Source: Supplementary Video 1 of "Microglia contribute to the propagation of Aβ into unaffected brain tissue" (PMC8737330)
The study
The authors graft wild-type embryonic neurons into the cortex of 5xFAD mice, a model of Alzheimer's disease, and ask whether microglia have a role in amyloid beta reaching unaffected tissue. One way they alter microglia is by removing the gene Irf8.

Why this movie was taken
It shows microglia at rest, with no laser injury, in an Irf8+/− mouse, which keeps one working copy of the gene; a companion movie shows an Irf8−/− mouse. The caption names no 5xFAD transgene and no graft. Green is most likely GFP expressed from the Cx3cr1 locus, which marks microglia; the caption does not state the label. Imaging was in vivo, probably by two-photon microscopy through a cranial window over the somatosensory cortex of an anaesthetised mouse, as in the paper's related lesion experiments. Single panel, 5 frames; the frame interval for this movie is not stated and no clock is printed. Scale bar 10 µm.

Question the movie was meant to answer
What do the cell bodies and processes of microglia do over time in uninjured cortex of an Irf8+/− mouse?

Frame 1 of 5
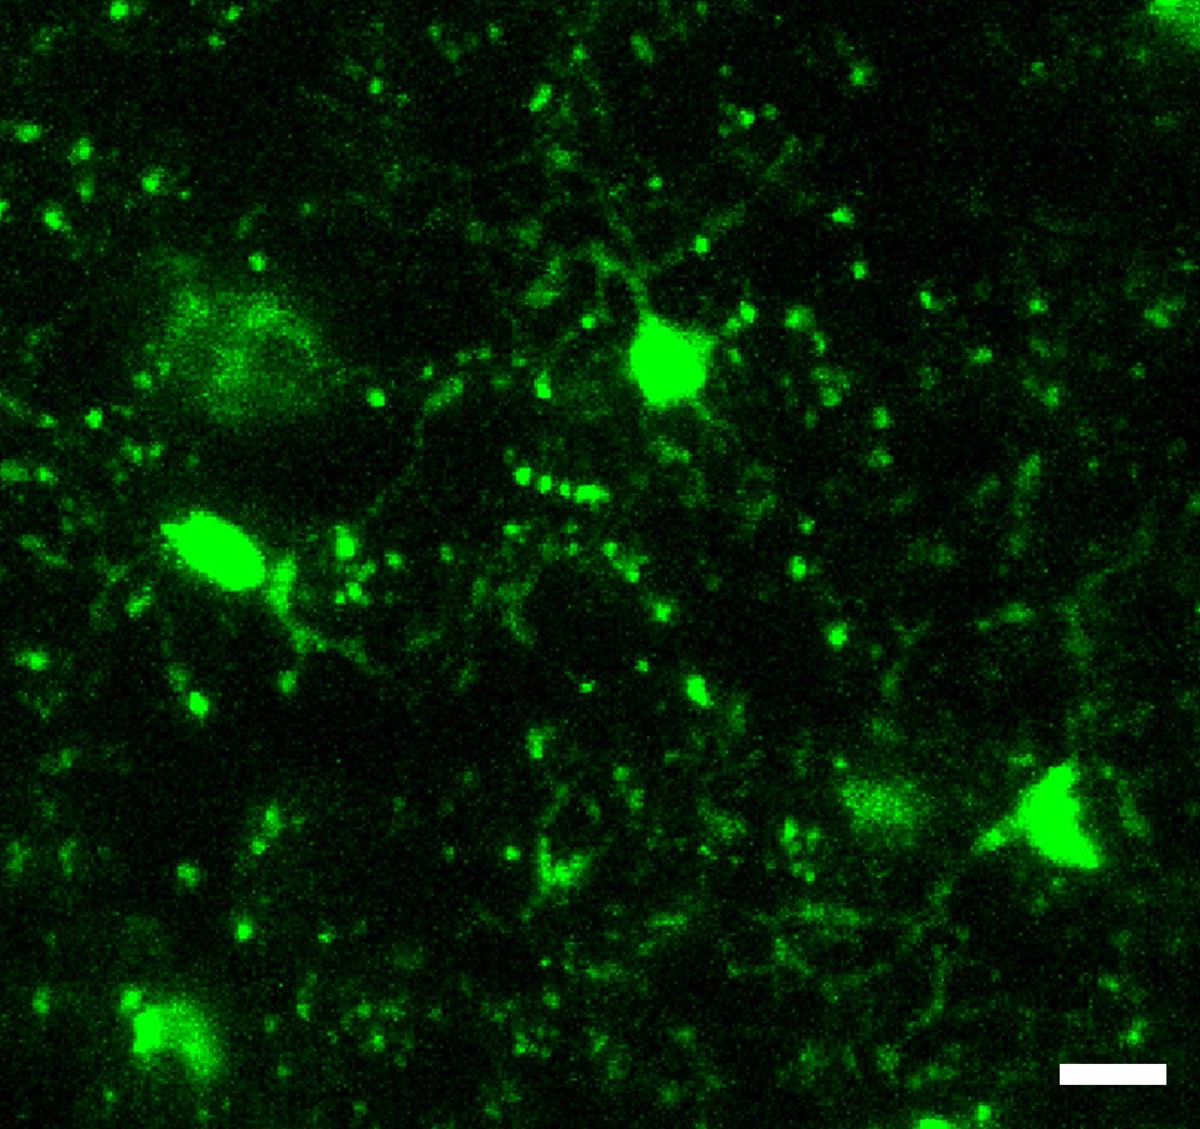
Microglia, the resident macrophages of the brain, tile the cortex here. Three have their cell bodies well in the focal plane, each about 5–10 µm across, with the central cell about 46 µm from the left one and 57 µm from the right one. That spacing fits the separate territories microglia usually keep, although hazier bodies lie about 16 µm to the side of the left and right cells, probably above or below them. In healthy cortex, the soma normally stays put while thin, branched processes extend and retract over minutes, sampling synapses, vessels and extracellular fluid. This surveillance depends on actin remodelling and on the potassium channel THIK-1, while P2Y12 steers processes toward ATP from damage [PMC5783715].

IRF8 is a transcription factor that helps establish microglial identity and reactivity; in other work, its loss leaves cortical microglia shorter, wider and without fine processes [PMC3498170]. This Irf8+/− animal retains one working copy, so it serves as the comparison for the knockout and tests whether somata hold position while processes move without injury.

The cells look ramified rather than amoeboid: the left one sends out a thick process that forks, and the central one bears several fine branches. Much of each arbor leaves the optical section, so many scattered dots are probably processes cut across or swollen tips, though some may be autofluorescent lipofuscin. One frame cannot show motility, and neighbouring processes do not visibly converge on any single site.

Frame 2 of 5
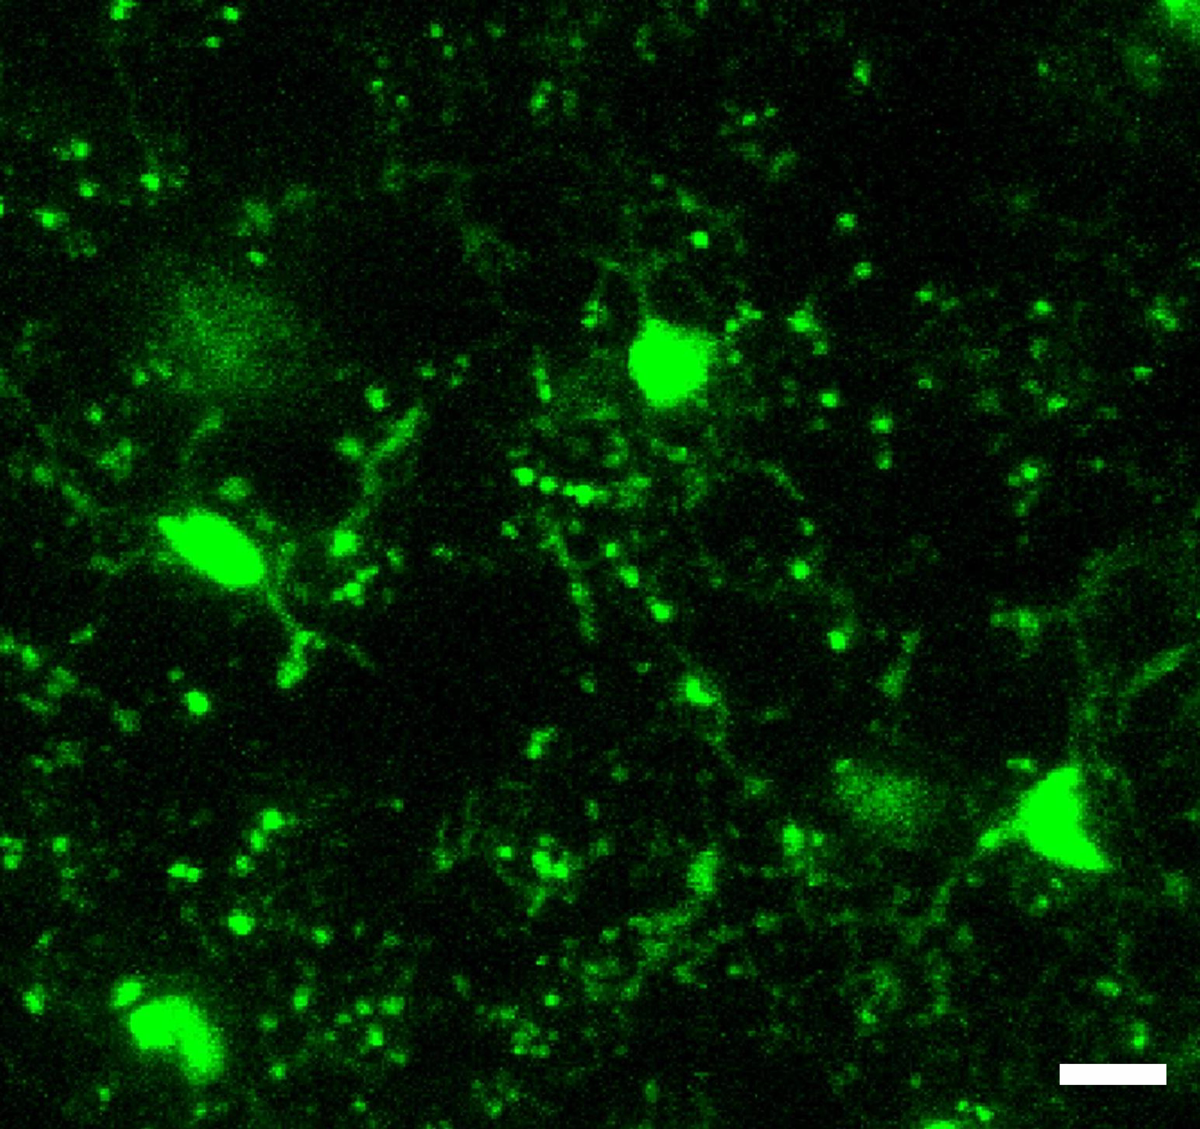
The microglia are remodelling their processes while their cell bodies stay in place, the pattern expected of surveillance in uninjured tissue. The three in-focus somata keep their positions and shapes, but their surroundings are rearranged. Between the left and central cells, close to where a faint strand ran, a much thicker process now rises about 14 µm from a bright punctum, with a round side knob near its middle; it lies a few micrometres beside the strand, so it may be a separate branch. A bulb about 2–3 µm wide has appeared just above the left soma, probably the swollen end of a process, and a strand about 10 µm long has appeared below the central cell. The left cell's forked process is thinner near its base and has a fuller tip on one branch, and a new segment appears beyond the right cell. Meanwhile, the central cell's upper branches have dimmed. Gains and losses in different directions suggest undirected sampling, probably driven by local actin assembly and disassembly. The lower-left cell has brightened and the upper-left haze has changed, so a small focal shift could account for some of these differences.

Many of the brightest dots, including the beaded row, barely move. That weakens my reading of them as motile process tips and makes lipofuscin or other stationary material more likely.

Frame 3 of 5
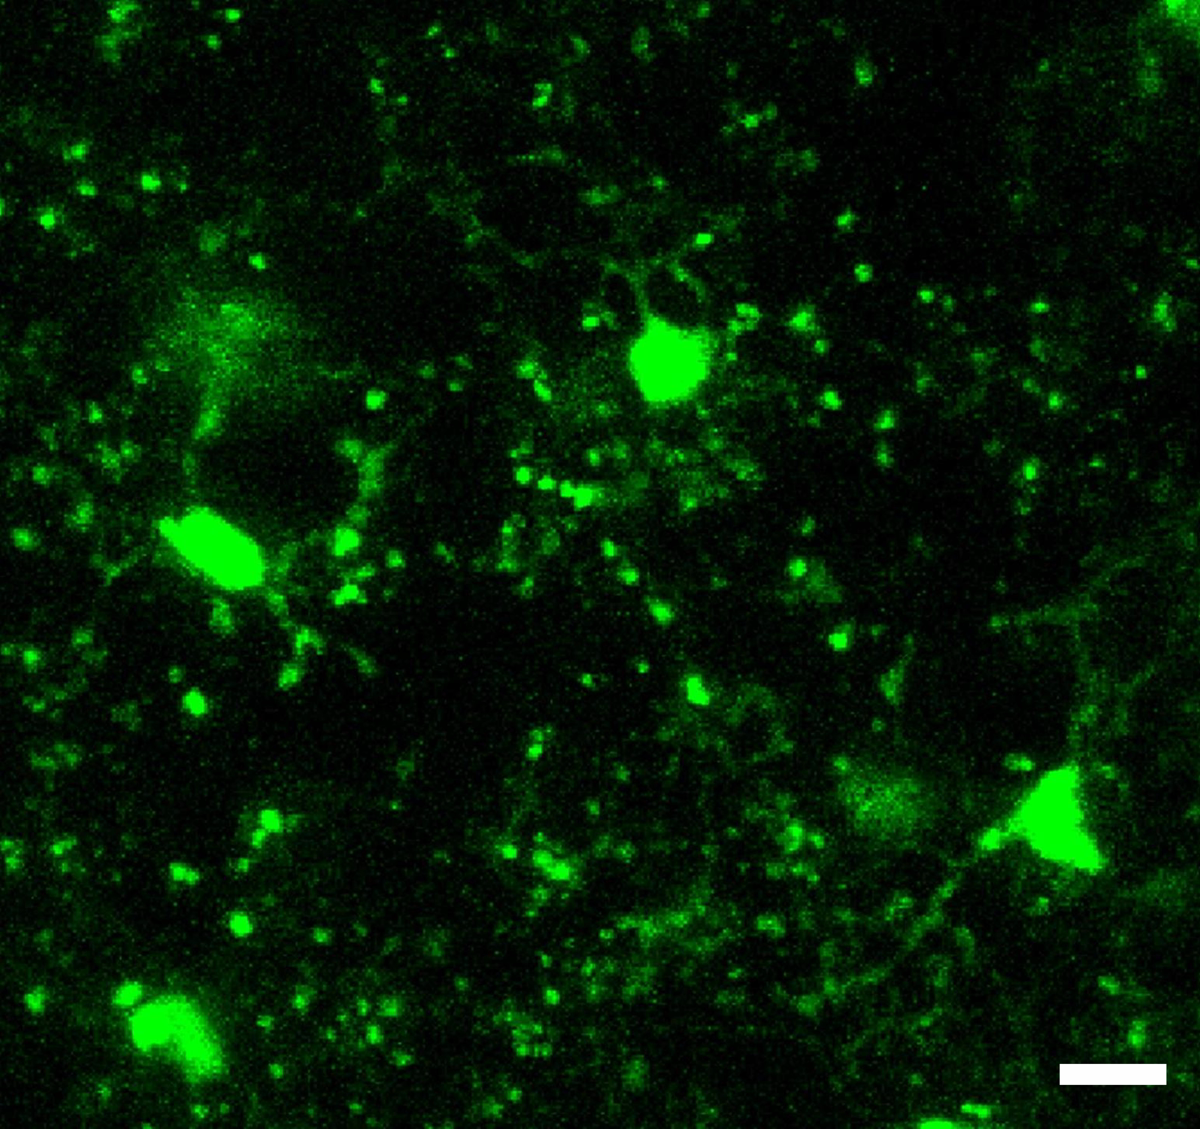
The microglia keep exchanging processes around fixed cell bodies, and growth and withdrawal now occur side by side within single arbors. Between the left and central cells, the process that had thickened loses about 5 µm from its far end, while the side branch near its middle becomes clearer. The bulb just above the left soma vanishes and a similar one appears just below it, so these are probably separate short-lived endings. Below the central cell, a roughly 10 µm strand disappears. The right cell's lower process can now be followed for over 20 µm, about twice as far as before, while one of its upper branches fades. This mixture, with no shared target, fits surveillance better than a response to damage, probably with actin assembling in some branches and disassembling in others.

The lower-left cell, which brightened strongly before, now hardly changes, and most stationary dots where the strand vanished are as bright as before; both favour real retraction there. However, the hazy cell at upper left has brightened and a process below it has sharpened, so part of that arbor may simply have come into focus. Beside the central cell's trunk a short curved branch is now distinct, but its long upper branches are still dim and broken, so retraction and a change of focus both remain possible for them.

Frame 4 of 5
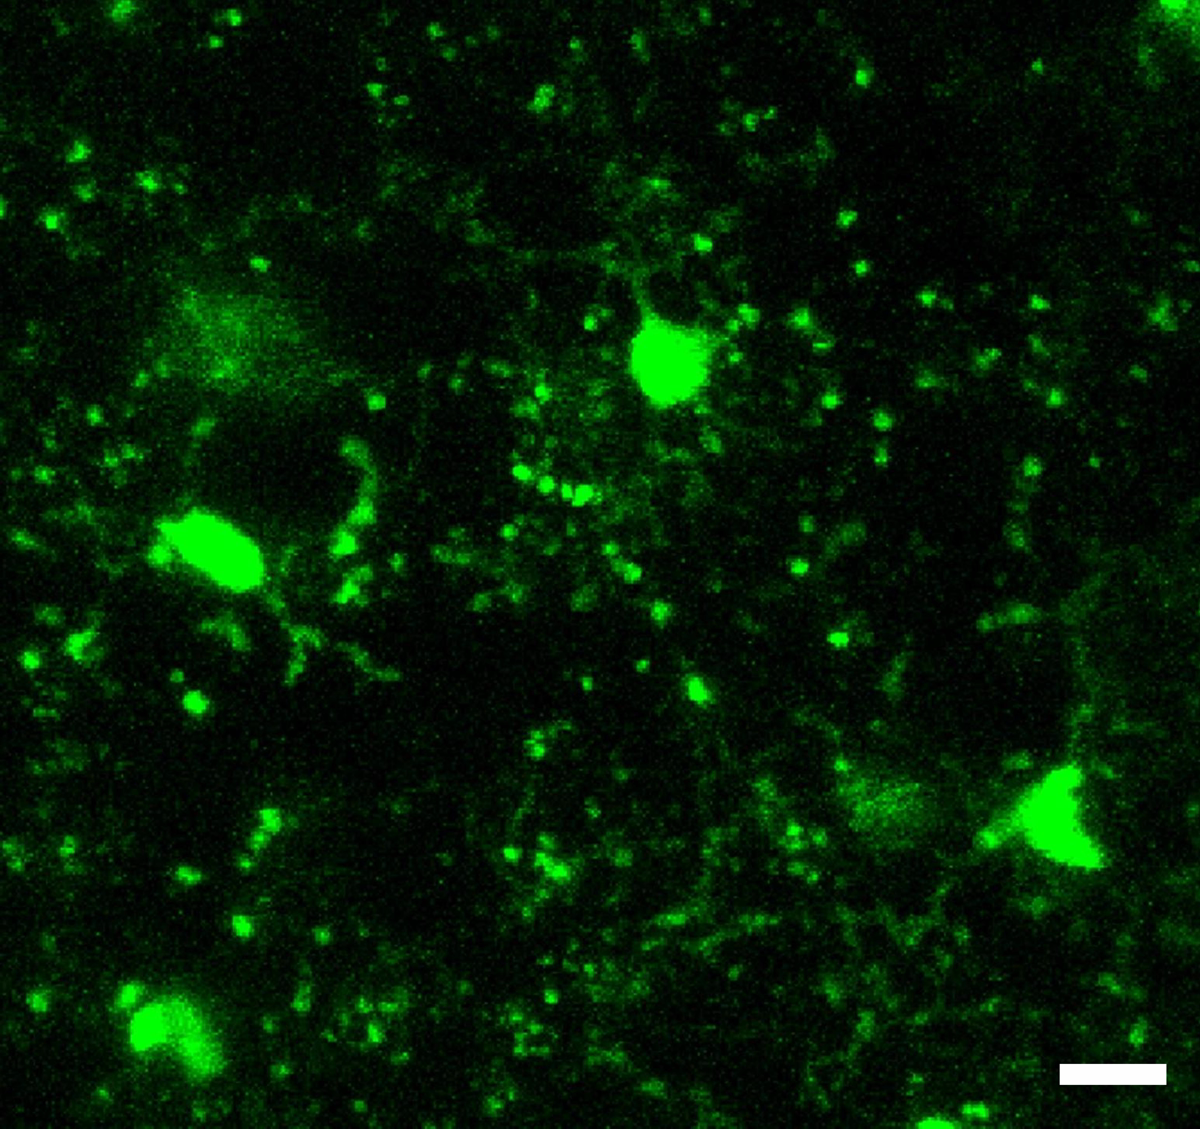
The microglia keep turning over individual branches while their cell bodies stay anchored, so surveillance continues without migration or a shift toward an amoeboid form. In the process between the left and central cells, one arm of the distal fork disappears while the other becomes a continuous, hooked branch. The left cell's lower fork also changes unevenly: its outer segment reaches roughly 2–3 µm farther, but the neighbouring branch loses its swollen tip. A round swelling now sits against the opposite pole of the left soma, and the bulb beneath the soma has become a bent fragment; both are probably process ends, since the soma itself keeps its outline. Opposite outcomes in sister branches suggest that growth is set locally, probably by actin turnover at each tip, rather than by one cue pulling the whole arbor.

Nearby dots hold position, but some dim and the lower-left cell dims too, so focus has probably shifted slightly. Such a shift explains the fork's longer arm less easily than its fading parts. The right cell's long lower process is broken and fainter again, so its earlier lengthening was transient or partly a change of focus. The process beneath the hazy upper-left cell fades along with that cell, supporting a focus effect there. Still no processes converge on a shared target.

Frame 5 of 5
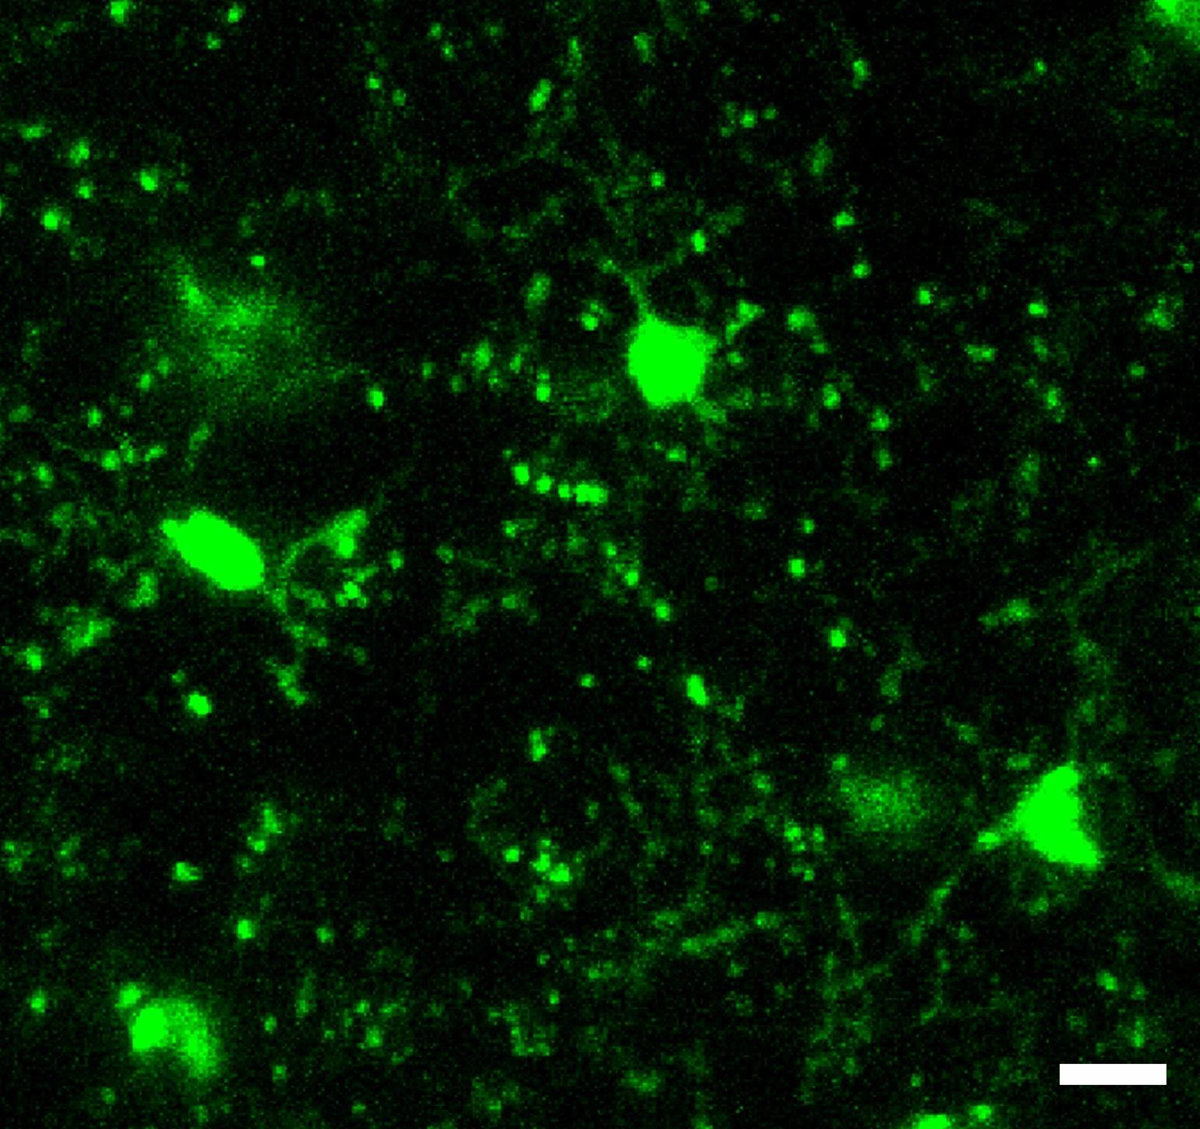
The microglia keep reshaping their arbors around stationary cell bodies, and branches that grew earlier are now withdrawn. The hooked branch beside the left cell loses its upper 6–7 µm, while a continuous stalk, far clearer than any trace of it before, joins its remaining, broadened end to the base of the left cell's process. That probably assigns this branch to the left cell. In the lower fork, the sisters swap: the outer segment that had lengthened shrinks to a faint remnant, and its neighbour regains a swollen tip and reaches about 2 µm farther. The swelling at the left soma's pole and the fragment beneath it are gone from those places. The lower-left cell is nearly as bright as before and nearby dots stay in place, which makes a pure focus change unlikely, so actin growth at each tip is probably short-lived and reversible.

The central cell regains a short stub on its lower side, where it had one at the start. Its trunk and long upper branches are also distinct again, so their earlier dimming was not lasting retraction. The right cell's lower process brightens in its middle but still has gaps near its base and farther out, so its extent remains uncertain. A process sharpening at the hazy upper-left cell may reflect focus.

Across five frames, no cell body migrates and no processes converge, consistent with surveillance. Without frame timing, speeds cannot be given, and Irf8 dosage effects need the knockout comparison.

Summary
Microglia survey the cortex by holding the cell body in place while fine branches extend and withdraw, probably through local actin assembly and disassembly. With no frame interval or clock, only frame order is available. From frame 1 to frame 5, the three in-focus somata keep their positions, within about 0.5 µm, and their non-amoeboid shapes.

The left cell remodels most clearly. Beside it, a thick process about 14 µm long appears in frame 2, loses its far end in frame 3 and becomes a hooked branch in frame 4. By frame 5 its upper 6–7 µm is gone, and a stalk links the remainder to the left cell. In the lower fork, one arm lengthens in frame 4 and shrinks to a remnant in frame 5, while its sister loses and regains a swollen tip. Bulbs around the left soma come and go: above it in frame 2, below it in frame 3, against one pole in frame 4. A strand about 10 µm long below the central cell is present only in frame 2. The central cell's upper branches dim in frame 2 and are distinct again in frame 5. The right cell's lower process is longest in frame 3 and broken in frames 4 and 5; focus may contribute. No processes converge on a shared site, as expected of surveillance without injury.

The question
In uninjured Irf8+/− cortex, microglial cell bodies stay put while their processes keep remodelling in varied directions. The movie answers this clearly for the somata (frames 1–5) and partly for the processes. Focus shifts slightly between frames 1 and 2 and between frames 3 and 4, judging from the lower-left cell, so the best evidence comes from pairs close in focus: the lost strand and shortened process (frames 2 to 3), and the left cell's hooked branch and lower fork (frames 4 to 5). Frames 1 and 5 also look close in focus, yet the left cell's branches differ. Many of the dots are saturated, so their steady brightness is a weak check on focus. The movie cannot give speeds, full arbor size or total gain and loss, because timing is missing and processes leave the optical section. It cannot by itself show what Irf8 dosage does. In the companion Irf8−/− movie, the cells carry coarse, sparsely branched processes and also keep their somata in place, in line with the loss of fine processes reported for IRF8-deficient cortex [PMC3498170]; one field per genotype and no wild type leave the size of the effect open.

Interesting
First, branches beside the left cell repeatedly change around one bright punctum that stays put, within about 1 µm, in all five frames, and the remaining branch broadens around it in frame 5. The punctum could be a lasting contact or a varicosity, or unrelated lipofuscin lying in the path. Confidence is low. Faster z-stacks with labelled synapses and spectral imaging would test this.

Second, the beaded row below the central cell keeps its place while processes turn over. It could be autofluorescent lysosomal material, which occurs in microglia even in young mice [PMC10624656], or a stable process. Similar stationary dots are scattered through the companion Irf8−/− field, where fine processes are few, which leans toward autofluorescence for many of them. I am confident the row is stationary, but not what it is. GFP-negative littermates and emission spectra would separate these.

Third, the lower-left cell keeps a compact lobe joined to a curved one throughout. It could be a microglial cell wrapping a capillary or neuron, a perivascular macrophage (also Cx3cr1-positive), or two touching cells. Confidence in the shape is moderate because focus varies. A vessel dye, a z-stack and later staining for CD206 and P2Y12 would help.

